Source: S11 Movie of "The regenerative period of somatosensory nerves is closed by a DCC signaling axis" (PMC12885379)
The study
The authors use a laser to cut the centrally-projecting axon of dorsal root ganglion (DRG) sensory neurons in living, anaesthetised zebrafish larvae, film for about a day, and test how DCC, cAMP and Rac1 signalling affect regrowth towards the spinal cord and growth cone actin.

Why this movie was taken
It is an unexposed control for a light-activated Rac1 experiment. The larva is 3 days old, Tg(sox10:Gal4);(UAS:LifeAct-GFP), injected with UAS:pa-Rac1-mCherry; the cut DRG carries this construct. It was treated with rp-cAMP (a cAMP antagonist) and not given the activating 445 nm light. The single greyscale panel appears to show LifeAct-GFP, which labels filamentous actin in DRG cells; the mCherry is not obviously shown. Frames are maximum projections of 40 µm stacks, 5 min apart, starting 0.1 h after the cut. A red open circle marks the regenerating growth cone once re-extension begins. Scale bar 10 µm. The caption says 23 h, but the printed clock runs 00:00:00 to 15:40:00; identification rests on caption and file order.

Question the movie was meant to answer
How do the position and actin signal of the growth cone change over time after the cut, without Rac1 photoactivation?

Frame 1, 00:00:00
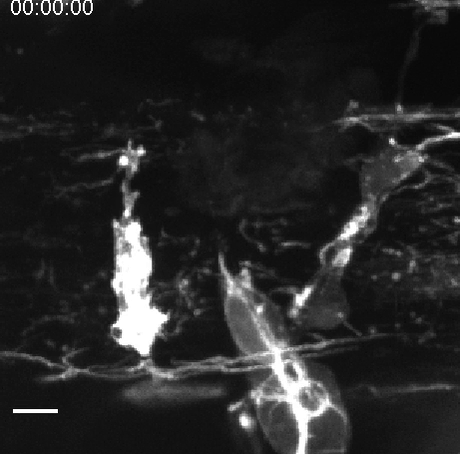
Dorsal root ganglion neurons sit beside the spinal cord and link the body to the central nervous system: a peripheral axon runs towards the skin, while a central axon enters the dorsal cord at the dorsal root entry zone and joins the longitudinal sensory tract. A regrowing axon needs a growth cone, whose actin filaments build filopodia and lamellipodia for travel. Entering the cord takes something else: zebrafish pioneer DRG axons cross with a compact, invadopodium-like actin concentrate at the cone's centre, and Rac1, which promotes branched actin, drives disassembly of invadopodia (PMC6362287). Here rp-cAMP opposes cAMP signalling and pa-Rac1 stays dark, so the movie tests what the cut neuron does without added Rac1 activity.

About 0.1 h after the cut, the axon appears severed and not yet regrowing. A cell in the central cluster sends up a tapering, actin-rich process that stops roughly 30 µm short of the dorsal tract, and the tract itself is missing above it while persisting on both sides. This is probably the proximal stump, though no circle yet confirms it. LifeAct outlines the cortex of the cells below, suggesting their bodies are intact. The sox10 driver also labels glia and pigment cells, so the saturated column beside the cluster may not be neuronal, and its actin cannot be compared reliably.

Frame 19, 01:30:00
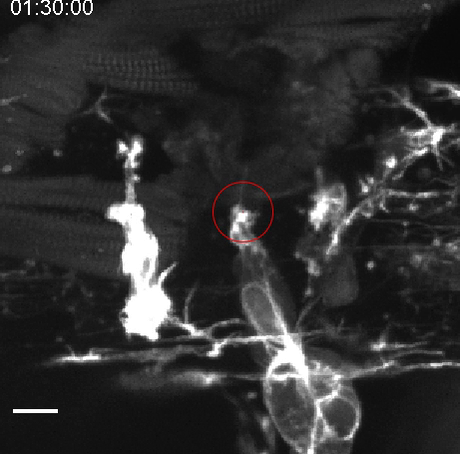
The cut neuron has rebuilt a growth cone and is re-extending dorsally without Rac1 photoactivation; the circle supports the earlier guess that the tapering process was its stump. Within 15 min the tip puts out several filopodia, and by 00:30 it spreads into a broad, ruffled fan. The cone then becomes more compact, with LifeAct concentrated in a bright core from about 00:40 and a thin filopodium reaching dorsally at 01:30. Allowing for tissue drift it advances roughly 7–9 µm between 00:30 and 01:30, faster in the first half hour than in the second. Endogenous actin regulators therefore still support assembly and advance; compaction may reflect less lamellipodial branching, stronger contraction or a shift towards the compact, invasive form of growth cone.

The neighbouring cell reaches the cone by about 00:15 and stays in touch, at least in projection, until 00:45, then draws away and becomes lumpy and broken up. It may be a glial cell, and the contact may be incidental; it begins before the fan is fully spread. Striated muscle actin now appears, suggesting the imaged volume shifted, so the loss of fine fibres dorsally cannot be read as degeneration.

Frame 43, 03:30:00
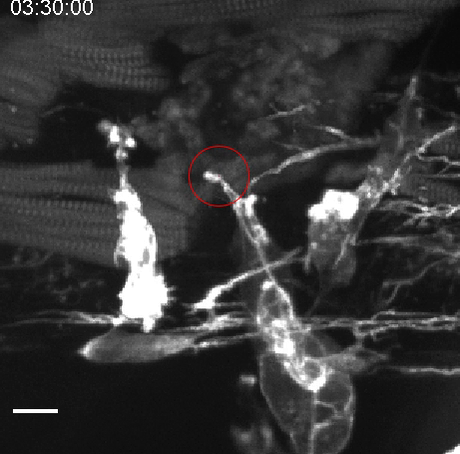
The cut neuron keeps regrowing without light-activated Rac1, but its growth cone now becomes a narrow tip whose actin comes and goes. The cone first stalls, losing its dorsal filopodium and pulling back about 2 µm by 01:50. By 02:10 it has extended again as a pointed tip angled to one side, advances until about 02:40, then holds its ground. Allowing for tissue drift, its net gain is only 5–6 µm. LifeAct marks a small terminal bulb rather than a ruffled fan, but between 02:55 and 03:05 the bulb shrinks to a faint dot, while the pale cell around the shaft looks broader; by 03:10 the bulb is bright again. Filaments at the tip are evidently lost and rebuilt within minutes, or the tip briefly tilts out of the volume. The missing fan fits little branched actin assembly, though one cell cannot show that rp-cAMP is the cause.

Behind it, the axon resolves as a thin shaft, so the tapering process called the stump earlier may include a paler cell around it, perhaps glia. A short actin-rich process beside the shaft at 03:30 could be a branch or belong to that cell. From about 03:00 a neighbouring cell also sends a long process across the shaft, at least in projection.

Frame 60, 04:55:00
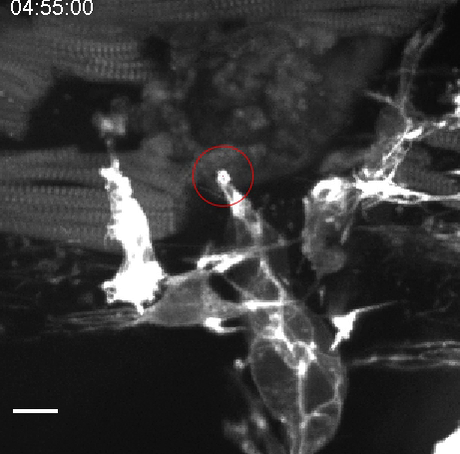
The regrowing axon has stalled. Its tip thins and dims by 03:45, then by 04:10 has gathered into a compact, actin-rich bulb that persists with only short spikes. The sideways-angled end seems to have been drawn back about 3 µm relative to the muscle, with no dorsal gain. By 04:55 LifeAct outlines the bulb around a darker centre, as if actin were mostly cortical. Actin is still being assembled but is not producing advance. Weak adhesion or excess contraction could explain this, but so could an invasive state: in other larvae, DRG cones at the entry zone pull in their filopodia and pack actin centrally (PMC6362287), for only about 26 min in regenerating axons (PMC6996490). This bulb has lasted longer, though nothing here marks the cord boundary.

Surrounding cells are far more mobile. The neighbour's process bursts into filopodia beside the shaft from about 03:50. By 04:40 the spindle-shaped cell body has apparently shifted into this region, probably as a migrating glial cell. On the ganglion's other flank, a cell brightens, rounds up and shrinks to a spiky remnant; retraction, movement out of the volume or death could explain this. Since the tip faltered before the filopodial burst, that burst probably did not start the stall.

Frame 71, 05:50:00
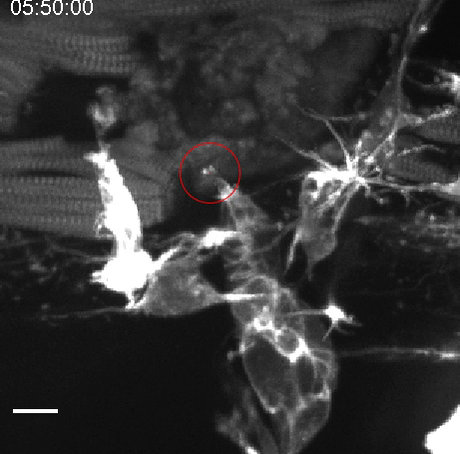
The stalled growth cone is losing its actin, but in flickers rather than all at once. The bulb persists until about 05:15, dims by 05:25, and breaks into a few faint puncta at 05:40 and 05:50; between these it brightens again at 05:35 and 05:45. The ganglion cells keep strong LifeAct signal, which argues against general bleaching and suggests repeated local disassembly and reassembly of filaments, as around 03:00, though the tip could partly be tilting out of the volume. Allowing for tissue drift, the cone gains no dorsal ground. Without light-activated Rac1 it does not rebuild a fan here, which fits weak branched actin assembly but does not prove a cAMP effect.

Behind it, the thin shaft is replaced by a broader, rippled outline from 05:40. The axon may be slackening and buckling, or the surrounding cell, probably glial, may be folding around it. The neighbour's crossing process has pulled back to a bright clump beside the shaft.

From 05:30 the large cell on the other side fans out long filopodia, some toward the cone, but only after the dimming began. The spiky remnant still remodels its protrusions, making death less likely.

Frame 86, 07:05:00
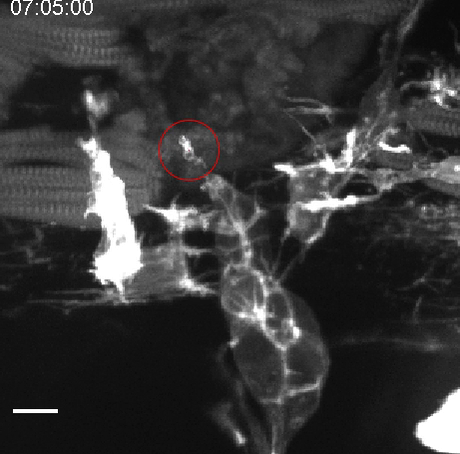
The growth cone recovers its actin and makes one of its fastest advances without Rac1 photoactivation, so the earlier loss was reversible. The tip stays faint and pulls back about 3 µm until 06:10–06:15, then reforms a small bulb by 06:30, becomes compact and LifeAct-rich by 06:50, and stretches into a beaded tip by 07:05. Allowing for tissue drift, it advances about 6 µm between 06:15 and 06:45, a net gain of roughly 3 µm over 05:50. The advance starts with the reappearance of tip actin rather than after it. Endogenous regulators can evidently restart assembly and traction together, but the cone stays narrow, without a fan, perhaps because branched assembly remains low.

From 06:00 the axon reappears as a continuous, actin-rich cable inside a paler outline, which favours a surrounding cell over the axon buckling suggested earlier. By 07:05 the cone lies beyond that outline on a thin link, so the axon probably leads its possible glial wrapping.

The neighbour extends several fine bridges toward the shaft, while the large cell on the other side replaces its filopodial fan with thick bundles. The spiky remnant fades by 06:15, which leaves death, withdrawal or departure from the volume open.

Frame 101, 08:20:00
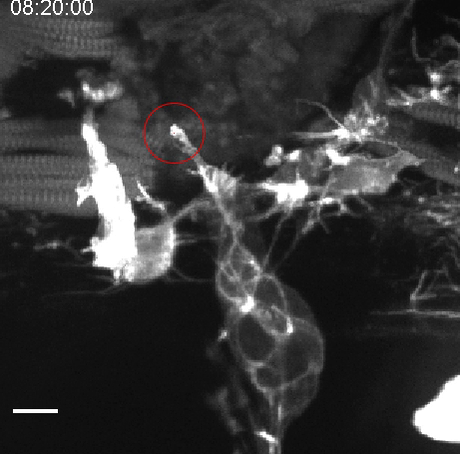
After one last thrust the growth cone is holding its ground and consolidating rather than advancing. At 07:15 it pushes a dense, spiked front about 3 µm ahead but withdraws it by 07:30, and the tip dims briefly at 07:35. It then becomes a slightly broader, hooked end at 07:40–07:55 and a compact bulb at 08:20; its remaining dorsal movement matches muscle drift. The faint link behind it fills in as a continuous LifeAct-rich shaft from about 07:30, so the axon has probably stabilised its earlier gain. Actin turnover persists without Rac1 photoactivation, but no lasting fan or productive protrusion forms.

The pale outline raises its own spiky, ruffled edge by 08:20, several micrometres behind the tip, strengthening the case for a separate sheathing cell, probably glial.

Nearby cells migrate much faster. From the far side, a spindle-shaped cell squeezes its body roughly 15 µm towards the axon between 07:35 and 07:55, resembling the jumps of cells that pull their nucleus along a leading process. The neighbour trims its fine bridges and rounds up, keeping one thick, arched process to the shaft. Neither change coincides with clear growth cone advance.

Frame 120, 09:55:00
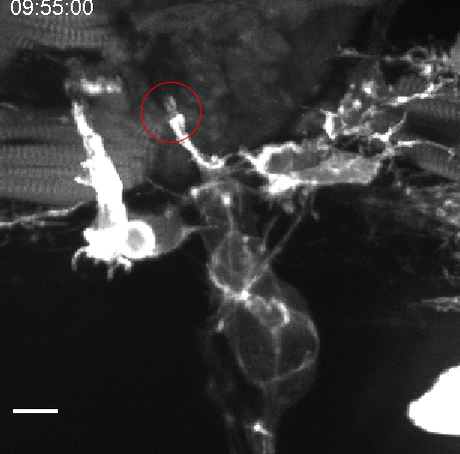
The neighbouring cell divides while the growth cone probes forward. Between 08:35 and 08:50 the cell becomes a sphere about 11 µm across with a strong LifeAct cortex, trailing thin retraction fibres; a furrow splits it into two lobes by 09:05, and two bodies of about 7 µm are distinct by 09:15. The outer one spreads and sends protrusions back towards the ganglion from 09:25. Rounding, furrowing and paired daughters in this order are the course of mitosis, so the trimming of bridges noted at 08:20 was probably early mitotic rounding, and this cell is more likely a proliferating glial or other crest-derived cell than a neuron.

The growth cone's dense actin core moves barely 1 µm beyond tissue drift. From about 09:05 it throws out a fainter extension, which reaches roughly 7 µm beyond the core at 09:20 and has shortened to about 4 µm by 09:55, still without a fan.

The migrating cell repeatedly bridges to the shaft, at 09:25 and again at 09:55, when the distal axon's base is bent towards it. The sheath's edge has drawn back, and the axon's link below is barely visible. Traction could be stretching or kinking it; breakage cannot be excluded, nor local actin loss.

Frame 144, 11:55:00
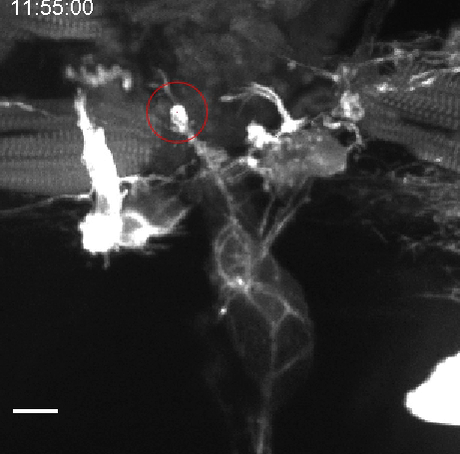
The axon remains intact and the growth cone is probing without keeping what it gains. By 10:15 a continuous LifeAct-rich shaft again joins the ganglion to the tip and its bent base has straightened, which argues against the breakage considered at 09:55. The faint dorsal extension is gone by 10:35. The bulb then edges about 2 µm forward by 10:45, but slips back about 3 µm by 11:55, leaving it slightly behind its 09:55 position relative to muscle. From 10:50 a thin filopodium appears, forks, and reaches roughly 7–8 µm beyond a compact, bright bulb. Without Rac1 photoactivation the cone can still assemble bundled actin, but perhaps too little branched actin or traction to hold its core forward; the persistent dense core could also be an invasive concentrate held back at a barrier.

The migrating cell gathers its leading actin into bright lumps by 10:35, then re-bridges to the shaft and arches a thick bundle toward the cone by 11:55, without reaching it.

The sphere beside the pigment-like column is one of the two daughter cells. It stays round with a strong cortex until 11:35 and flattens by 11:55, while its sister has long since spread and reached towards the shaft, so the two leave mitosis very unevenly.

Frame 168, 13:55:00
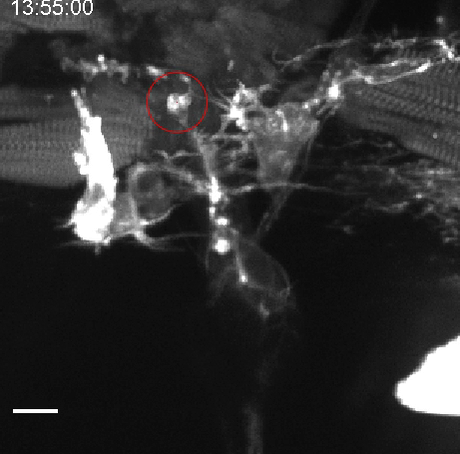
The growth cone stays parked while its filopodium reaches an actin bar lying across its path. At 12:05 the long filopodium ends in a T, on a short bar running along the body axis several micrometres dorsal of the bulb; the link is clear again at 12:25 and lost by 12:35, but the bar remains. Either the filopodium split along a longitudinal substrate, as DRG axons do on joining the dorsal tract, or it touched another cell's process. By 13:35 the bar lies in a lumpy row running from the dorsal end of the pigment-like column. The bulb leans about 2 µm forward at 12:25, returns, and becomes lobed by 13:55, with no lasting gain without Rac1 photoactivation.

In the ganglion, the lower cells keep fading from the ventral side, continuing a loss of signal that has run since the start, so this looks more like tissue leaving the volume than sudden collapse. Nearer the shaft, actin brightens into cables from 12:35 and breaks into clumps and beads by 13:45–13:55. Contracting glia or local degeneration could cause that; LifeAct alone cannot tell.

The migrating cell thrusts a thick process close to the cone by 13:35, which bursts into filopodia by 13:55. Beside the column, both daughter cells persist with nucleus-like dark centres, and processes from this area reach the shaft.

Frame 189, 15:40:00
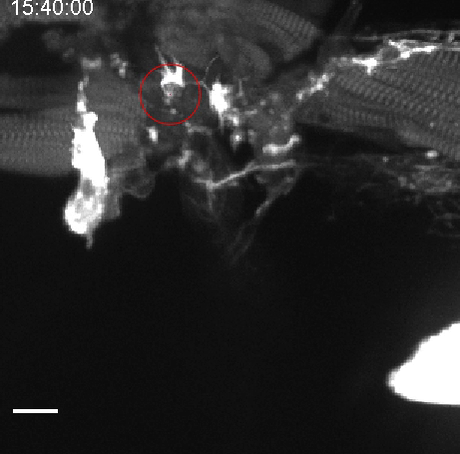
The growth cone's dense bulb gives way to a brighter actin cap just dorsal to it, and whether the cap belongs to the neuron is unclear. The actin bar that met the filopodium at 12:05–12:25 thickens into an arched cluster over the bulb by 14:05, thin strands join the two at 14:15–14:25, and they merge by 15:00–15:05. By 15:40 this is a bright cap bearing short dorsal filopodia, about 3–4 µm beyond a few dim puncta. If the bar was the cone's own branch, protrusive actin assembly has moved forward into it without Rac1 photoactivation. However, the circled position matches tissue drift, and the bar was also continuous with a row of puncta from the pigment-like column, so the cap may come from the dorsal tract or a neighbouring cell.

The shaft fades by 14:50 and can no longer be traced to the cone. The ganglion goes on dimming from its ventral side, the daughter cells beside the column fade too, and different muscle comes into view, so tissue is probably leaving the volume, though degeneration remains possible.

The migrating cell becomes star-shaped and touches or overlaps the cone around 15:00–15:05, then compacts beside it. The cluster formed about an hour earlier, so this contact did not trigger it.

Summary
DRG neurons regrow a cut central axon by building a growth cone, where actin assembly drives protrusion and adhesion lets it pull forward. Here the neuron restarted without Rac1 photoactivation, forming a ruffled fan by 00:30 and advancing roughly 7–9 µm by 01:30. The cone then narrowed, gained 5–6 µm by 03:30, and stalled as an actin-rich bulb by 04:10, drawing back about 3 µm by 04:55. LifeAct almost disappeared from the tip around 03:00 and flickered out again between 05:25 and 06:15, when the tip withdrew a further 3 µm or so; its return came with a 6 µm advance by 06:45. Afterwards a compact core held to within about 3 µm of its place relative to muscle, while a thrust (07:15), an extension of about 7 µm (09:20) and a forked filopodium (10:50–12:25) brought no lasting advance. Nearby sox10-lineage cells, probably glia, migrated, touched the axon, and one divided (08:35–09:15). By 15:40 the ganglion had faded, probably largely by leaving the imaged volume, and the actin cap at the tip could not be assigned securely to the cone.

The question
Partly answered. Without photoactivation, the cone advanced early, retreated, regained ground quickly at 06:15–06:45, then stayed nearly parked from 07:05; most later dorsal movement of the circle was tissue drift. Its actin changed from a broad fan (00:30) to a bulb (04:10–05:15), faint puncta (05:40), a compact core (06:50–13:55, with brief dips) and an ambiguous cap (15:40). In other larvae such compact cores mark attempts to invade the cord, usually brief (about 26 min) in untreated regenerating axons (PMC6996490), so this long-lived core may be an invasive state that rp-cAMP prolongs. The illuminated companion larva (S12) instead bore splayed filopodia on a long shaft, with no comparable lasting bulb, but that is one larva each. No re-entry into the spinal cord was clear, as nothing marks its boundary. Drift, projection and saturation limit measurement, and the printed clock ends at 15:40 despite the 23 h caption.

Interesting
1. The cone twice nearly lost its actin (03:00; 05:25–06:15) and rebuilt it, the second time with a fast advance. Stalling may be a reversible reset, perhaps of adhesion or filament supply. Moderately sure; tilt out of the volume could mimic it. A membrane marker imaged with LifeAct in full stacks would test this.

2. The cone's filopodium ended in a T on a dorsal actin bar (12:05–12:25), and that bar later thickened into the cap over the bulb. The axon may have begun to branch along the dorsal tract, or met another cell there. Unsure, because the link was lost at 12:35. A neuron-only label with a marker of the cord surface would decide.

3. A pale, ruffled sheath seems to surround the shaft, with the axon leading it by 07:05, and a neighbouring cell rounded, furrowed and became two (08:35–09:15). Injury may recruit proliferating glia that follow regrowing axons. Confident of the division, less of cell identity; an injury response is a guess. Glial and histone reporters in cut and uncut ganglia would test it.

